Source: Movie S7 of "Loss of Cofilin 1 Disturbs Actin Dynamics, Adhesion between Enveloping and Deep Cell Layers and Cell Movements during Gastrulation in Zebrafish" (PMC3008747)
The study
The authors use antisense morpholinos (MOs) to knock down cofilin 1 (cfl1), an actin-binding protein that affects actin filament turnover, in zebrafish embryos, and test its role in cell movements during gastrulation.

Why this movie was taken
It is the control-into-control condition of a cell transplantation assay, in which control or cfl1-MO donor cells are placed in untreated or cfl1-MO hosts. Here donor embryos received a standard control MO plus rhodamine-dextran, and their cells were moved into an untreated wild-type host at about the sphere stage. Red is the injected dextran filling donor cells; host cells are unlabelled and appear black. Only transplanted cells taking part in epiboly (spreading toward the vegetal pole) were selected; the pole's direction in the frame is not stated. Single-panel confocal movie, 15 s between images, 10 min in total, clock at lower left. Frames may be repeated in the file. Scale bar 25 µm.

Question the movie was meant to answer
What shapes do control donor cells take in an untreated host, what protrusive activity, if any, do they show, and how do they move?

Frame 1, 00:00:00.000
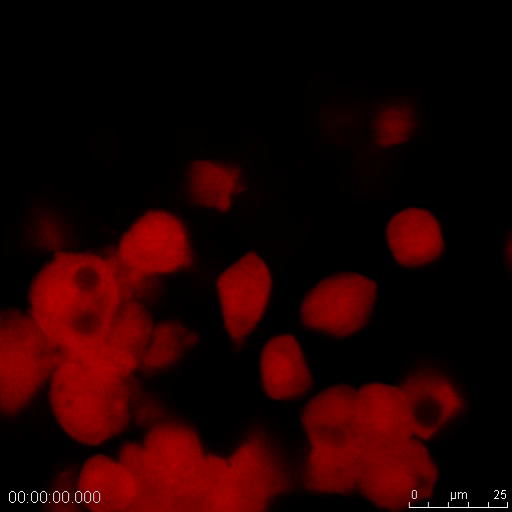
These are deep cells of the zebrafish blastoderm, the loosely adherent cells between the outer enveloping layer and the yolk. In epiboly they intercalate and spread toward the vegetal pole, gripping neighbours through cadherins while their actin cortex sets shape and drives protrusion. Cofilin severs and disassembles actin filaments, recycling subunits and keeping the cortex remodelling. Here both donor and host should have normal cofilin, so this pairing sets the baseline for judging knockdown cells. Dextran fills donor cytoplasm but does not mark actin, so thin protrusions may be missed, and the dark spaces are probably packed with unlabelled host cells.

The donors have partly dispersed: several sit singly among host cells, while others remain in clusters. Most single cells are compact, about 15 µm across, rounded or bluntly polygonal, as expected for cells squeezed by neighbours. One is drawn into a taper, about 22 µm long, ending in a faint tip. Two cells look protrusive: a ragged donor above the left cluster carries short, blunt projections along one side, and a small donor beside that cluster bears a short knob. These could be blebs or blunt actin-driven protrusions. Round dextran-poor areas in a few cells may be nuclei or vacuoles. A single frame cannot show whether the tapered cell is extending, retracting or merely wedged, nor which way any cell is travelling.

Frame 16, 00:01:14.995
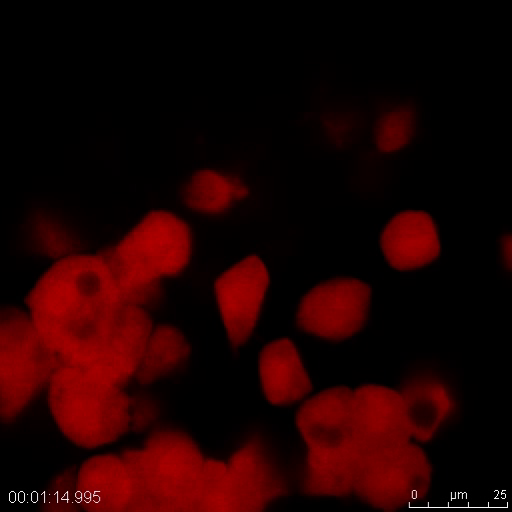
The control donors are remodelling their surfaces within tens of seconds while the cells themselves barely travel. The small donor beside the left cluster loses its knob by about 30 s and is left smoothly rounded. That speed suits a bleb, where membrane pushed out by cytoplasmic pressure regains an actin-myosin cortex and is pulled back, although the knob may simply have slipped out of the optical section. The ragged donor above the clusters rounds up, its two blunt projections giving way to a single knob. Such turnover requires actin to assemble and disassemble quickly, as expected with normal cofilin, but dextran cannot show that directly.

The tapered cell keeps its point, probably because it is polarised or wedged. It also appears to reach toward the egg-shaped donor below it: faint flecks lie beside its tip at first, and by 1:00 a very faint, thin process reaches into the roughly 5 µm gap between the two cells. It could be a filopodium holding enough cytoplasm to carry dextran, or a thread left from an earlier contact; which of the two donors made it is not clear.

The isolated donors shift together by only 1–2 µm, keeping their spacing; this could be tissue flow in epiboly or embryo drift, and shows no individual migration.

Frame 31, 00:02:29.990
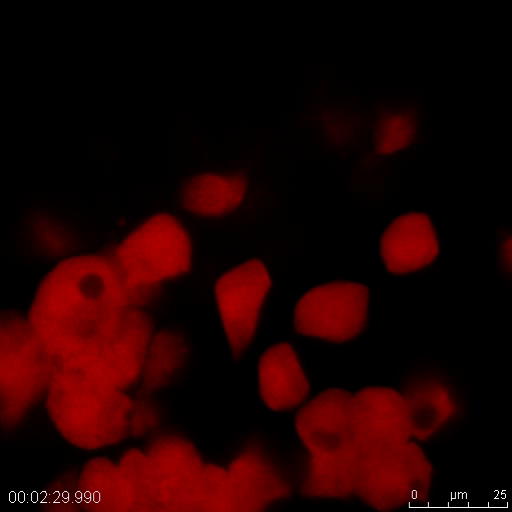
The control donors keep reshaping without clear individual migration, and they make faint, thin processes as well as blunt lobes. The process between the tapered and egg-shaped donors lasts to about 2:00 and has gone by 2:30, although the gap does not change. A lifetime of a minute or so suits a filopodium-like protrusion that withdraws or breaks contact; it may also have left the optical section. A very dim donor beyond the isolated cells shows similar wisps at about 1:15–2:15, directed away from its brighter neighbour.

In the ragged donor above the clusters, the knob is still distinct at 1:30, then its base broadens, and by 2:30 it has merged into a longer cell that keeps a faint pointed extension on one side. The cell body seems to have filled the protrusion rather than pinching it back. Cytoplasm could be flowing into a widening bleb or lobe as the cortex loosens there and re-forms, although a shift in focal depth could mimic it.

Corners also soften: the egg-shaped donor loses its sharp edge toward the right-hand cluster, while its oval neighbour becomes more angular. Changing cortical tension and contact with unseen host cells probably both contribute. The small donor beside the left cluster only dims, probably leaving the focal plane.

The tapered cell keeps its point. It and the other isolated donors drift together by about 1 µm, which still favours passive movement over individual crawling.

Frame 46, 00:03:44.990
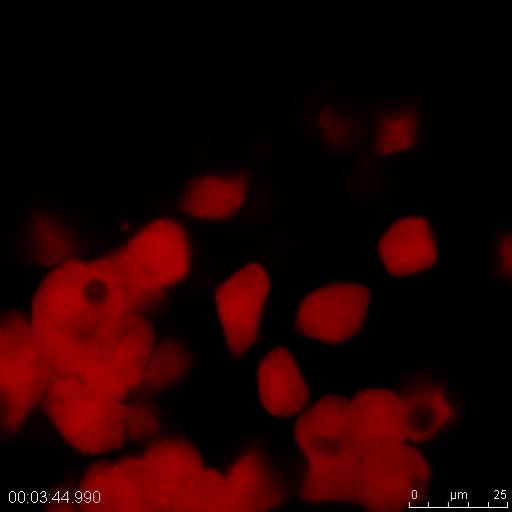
The tapered donor starts to remodel its narrow end without extending it. The region just behind the tip begins to fill out; by 3:30 a small shoulder appears on the side facing the oval donor, and by 3:45 the point is blunter. The broad end slims by about 1 µm. Both ends move about 1 µm together and the cell's length stays near 23 µm, so this is shared drift, not an advancing tip. Cytoplasm is probably shifting toward the taper as cortical tension or the squeeze from hidden host cells changes, although a focal shift could also broaden the point. The taper is therefore slowly adjustable, and there is still no sign of a leading edge.

The oval donor becomes more lemon-shaped, while the donor below it smooths toward an egg shape. The ragged donor keeps its faint pointed extension. These gentle changes, without obvious new blebs, fit a cortex that stays pliable.

Displacements are not uniform: the oval donor moves only about 0.3 µm, the tapered and egg-shaped donors 1–1.5 µm, and the small donor beside the left cluster nearly 2 µm. Local tissue deformation may therefore add to drift, but no donor clearly migrates on its own.

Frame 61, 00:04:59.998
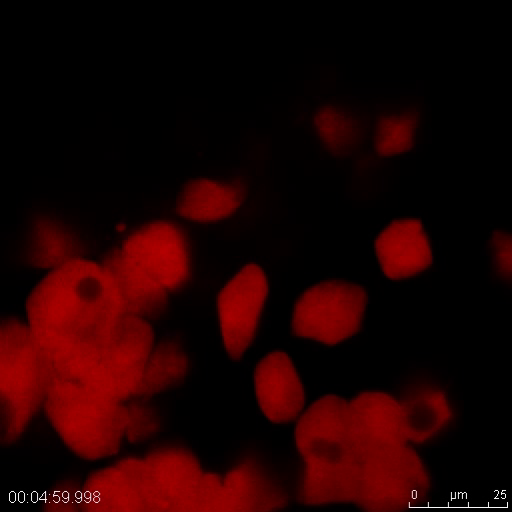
The tapered donor finishes filling its narrow end. The concave flank facing the left cluster bulges out and the shoulder on the other side smooths away, leaving a blunt teardrop by 5:00, while the broad end slims slightly and both ends stay almost in place. The cell thus evens out its girth without advancing, as if cytoplasm redistributes under a yielding cortex or hidden neighbours shift their squeeze; a focal change could add to the blunting.

Other control donors become more angular. The isolated donor farthest from the left cluster squares off, and the oval one gains corners. Flat faces and corners probably reflect contact with unlabelled host cells. The ragged donor above the clusters rounds its body but keeps a faint extension on one side, either a thin protrusion or a part out of focus. No clear new bleb forms.

The very dim donor beyond the isolated cells roughly doubles in brightness and becomes a definite cell beside its steadier neighbour. It is probably moving between layers toward the optical section, though local tilt of the tissue could bring it in as well.

Displacements are about 1 µm but differ between cells: the oval donor shifts toward the nearly stationary tapered one, while the egg-shaped donor moves toward the right-hand cluster. This supports local tissue deformation beyond uniform drift, still without clear crawling.

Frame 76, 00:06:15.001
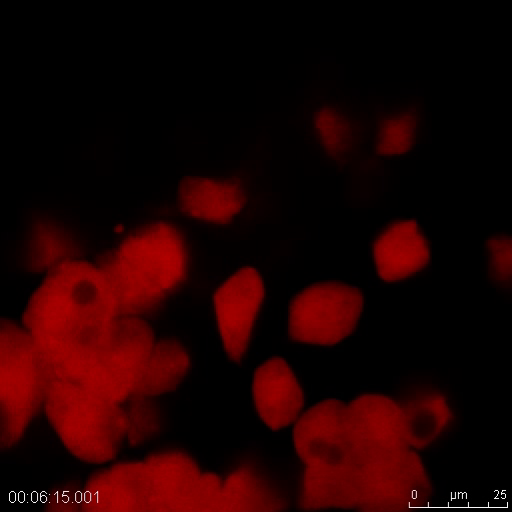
The control donors are now becoming more angular, as if settling against hidden neighbours, and they reverse shapes within about a minute. The tapered donor does not stay a blunt teardrop: its narrow end sharpens again from about 5:30, and by 6:15 a distinct corner faces the left cluster, with a straight flank running down to the point. From about 5:15 the point itself carries a faint, thin spike, roughly 1–2 µm long, aimed toward the egg-shaped donor. This may be a filopodium-like probe, or a strand held by an adhesive contact.

The egg-shaped donor draws its lower end into a blunt point. Its side meets the right-hand cluster by about 6:00, closing a gap that was some 3 µm wide at the start. Local squeezing, adhesive pull or its own movement could bring the cells together.

The ragged donor changes fastest, becoming blocky by 5:30 with a blunt lobe at one corner; none of the isolated donors forms a clear round bleb. The small donor beside the left cluster brightens and sharpens, supporting the view that its earlier dimming was a focal shift.

The tapered and oval donors move about 1 µm together, keeping their spacing, while the egg-shaped one moves about 1.5 µm, more directly toward the cluster. Tissue movement explains the shared part better than crawling, but the egg-shaped donor's excess may be its own.

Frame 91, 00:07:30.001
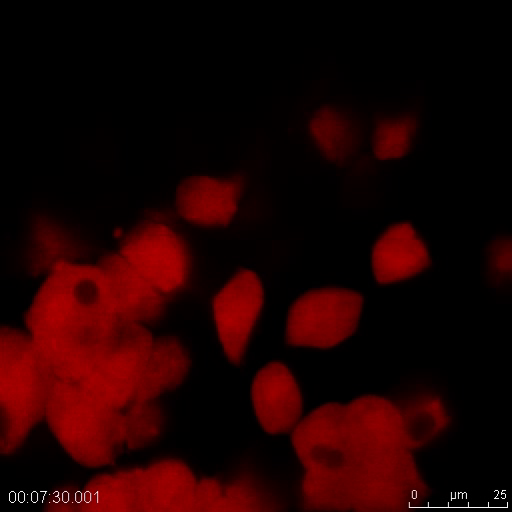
The control donors keep adjusting their corners without clear crawling. The egg-shaped donor loses its blunt lower point and is a smooth ellipse by 7:30, while the oval donor sharpens at opposite ends into a lemon shape from about 6:45. Such opposite changes in close neighbours suggest that each cell responds to its own contacts and cortical tension. The tapered donor's body scarcely changes, but a faint spike at its tip, most distinct at 6:30–6:45 and aimed toward the egg-shaped donor, weakens by 7:15–7:30. It is probably a short, thin protrusion that withdraws, unless it leaves the optical section. The ragged donor rounds its body but keeps a faint extension on the side away from the left cluster, possibly a thin protrusion partly out of focus.

In the left cluster, cell boundaries and small dark clefts become clearer, especially beside a dim cell that brightens at its edge. Contacts may be loosening there, but a focal shift could equally reveal existing borders.

Most isolated donors and the right-hand cluster move roughly 1 µm in a similar direction. The egg-shaped donor shares much of this but again gains about 0.5 µm on the cluster it now touches. Passive tissue flow or drift explains the shared part; no sustained bleb or leading edge appears.

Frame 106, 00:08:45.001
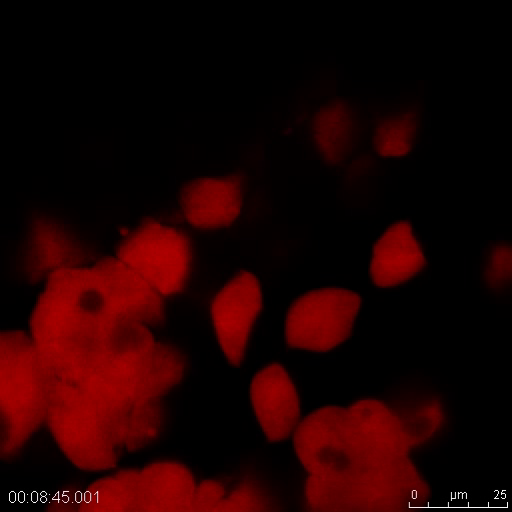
The control donors keep recycling their corners, which suggests a cortex that yields and recovers as contacts with hidden neighbours change. The egg-shaped donor, a smooth ellipse at 7:30, gains flat sides by about 8:15 and again narrows to a blunt lower end by 8:45, much as it did at 6:15. The isolated donor farthest from the left cluster draws one corner into a narrower peak with a slightly hollow flank, perhaps pulled by an adhesive contact or pressed by a host cell. The tapered donor also hollows on its flank facing the oval donor, from about 8:15, so that it begins to look bent, probably for a similar reason. The oval donor barely changes, and the ragged donor's faint extension shrinks.

In the left cluster, the dim cell brightens up to a straight, narrow cleft that does not widen, while a neighbour's rounded dextran-poor area emerges. A focal shift therefore explains this better than loosening contacts.

The cluster's upper part and the ragged donor move about 1–1.5 µm, partly toward the isolated cells, which shift less than 1 µm and slightly the opposite way. Such relative motion supports local tissue deformation; no donor shows a sustained bleb or leading edge.

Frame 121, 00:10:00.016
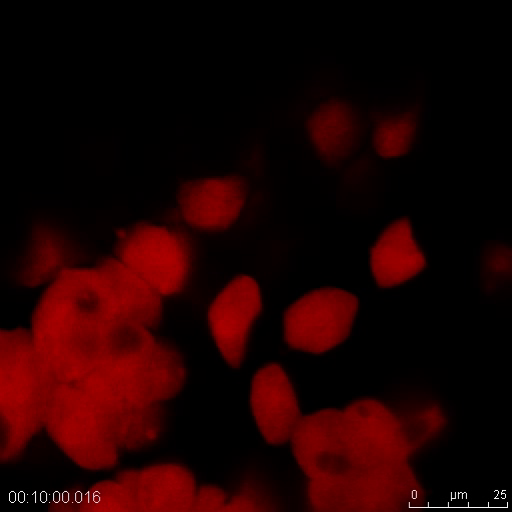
The control donors end with a brief, thin connection between two neighbours and one rapid change of margin. A faint strand grows from the oval donor's nearest corner from about 9:00, reaches the apex of the egg-shaped donor at 9:15–9:30, and has largely withdrawn to a stub on the oval donor by 10:00. The cells stay about 5.5 µm apart throughout, so the strand probably is a filopodium-like protrusion, perhaps touching by adhesion; a membrane thread passing through the focal plane is also possible.

The small donor beside the left cluster, which carried the knob at the start, turns its angular outer margin into a smooth, rounded lobe between about 9:30 and 9:45. It may be a broad, low bleb or a corner relaxing under cortical tension; a focal shift may contribute, since dextran-poor areas nearby also change.

The tapered donor deepens its hollow flank, the oval donor trades its lemon points for blunter corners, and the donor farthest from the left cluster keeps its hollow flank, probably moulded by a hidden host cell. The egg-shaped donor rounds its lower end while lengthening by about 1 µm.

Displacements in this interval stay within about 1 µm, but over ten minutes the tracked cells have been carried some 3–9 µm, largely the same way. This control baseline is compact cells with pliable outlines, small brief protrusions and mostly shared movement.

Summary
Deep cells of the zebrafish blastoderm spread toward the vegetal pole as loosely adherent neighbours. Actin-myosin tension, internal pressure and cadherin contacts set their shape, and cofilin-driven filament disassembly should keep the cortex able to remodel. Here control donors sit among unlabelled host cells, singly or clustered. At 0:00 one small donor has a knob that is gone by about 30 s. By 2:30 a larger, ragged donor's blunt projections have reduced to one knob, which merges into its body. Later changes are mostly slow and reversible. The tapered donor blunts its point by 5:00, sharpens again by 6:15 and, from about 8:15, hollows one flank. The egg-shaped donor alternates between a narrowed and a rounded end, while another donor squares off at 5:00 and hollows one flank by 8:45. Faint thin processes also come and go: between the tapered and egg-shaped donors at about 1:00–2:00, at the tapered tip at about 5:15–7:15, and from the oval to the egg-shaped donor at about 9:00–9:45. Each interval shows little displacement, but over ten minutes the tracked cells are carried about 3–9 µm, largely in one direction, at roughly 0.3–0.9 µm/min.

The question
Control donors are compact, rounded to bluntly polygonal or tapered cells, with mostly smooth outlines and changing corners. Protrusions are small and mostly short-lived: blunt knobs at 0:00–2:30, the faint thin processes above, and a possible low bleb on the small donor beside the left cluster at about 9:30–9:45. A faint extension on the ragged donor lasts longer, from about 1:45 to beyond 8:30. None shows sustained blebbing or a broad leading edge. The donors move mainly together, but not uniformly: most shift 4–7 µm, while the egg-shaped donor moves about 9 µm and gains on its neighbours. The movie answers clearly for overall shape and partly for protrusions and movement. Dextran shows only the thickest or brightest thin extensions, one plane hides depth, and without host or yolk landmarks epiboly cannot be separated from embryo drift. This movie alone cannot show what cofilin contributes.

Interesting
First, the egg-shaped donor travels farthest, lengthens from about 16 to 20 µm and closes a 3 µm gap with the right-hand cluster by about 6:00, then stays against it. It could be squeezed between host cells, drawn by adhesion or moving actively. The approach is fairly certain, the cause is not. Membrane-labelled hosts and cadherin imaging, or laser cuts beside the cell, would help.

Second, faint thin processes cross the 5 µm gaps between donors for a minute or so without the gaps narrowing. They could be filopodia testing contacts, or threads left from earlier ones. Their presence is moderately certain, their nature is not. A membrane marker with an actin reporter would tell these apart and reveal any that dextran misses.

Third, a barely visible donor beyond the isolated cells brightens several-fold from 0:00 to 10:00 while its neighbour changes little, and a donor on the far side of the right-hand cluster dims by about half. This could be radial intercalation, with cells moving between layers. Other work tracking zebrafish deep cells finds radial intercalation both toward and away from the surface (PMC3744077). Confidence is low to moderate, since opposite changes in different places would also follow from a tilting tissue. Tracking through z-stacks with labelled nuclei would test it.

Fourth, neighbouring donors change corners independently while drifting together, suggesting that local contacts and cortical tension set shape separately from bulk movement. Confidence is moderate. Lowering myosin activity in donors alone would test their own contribution.

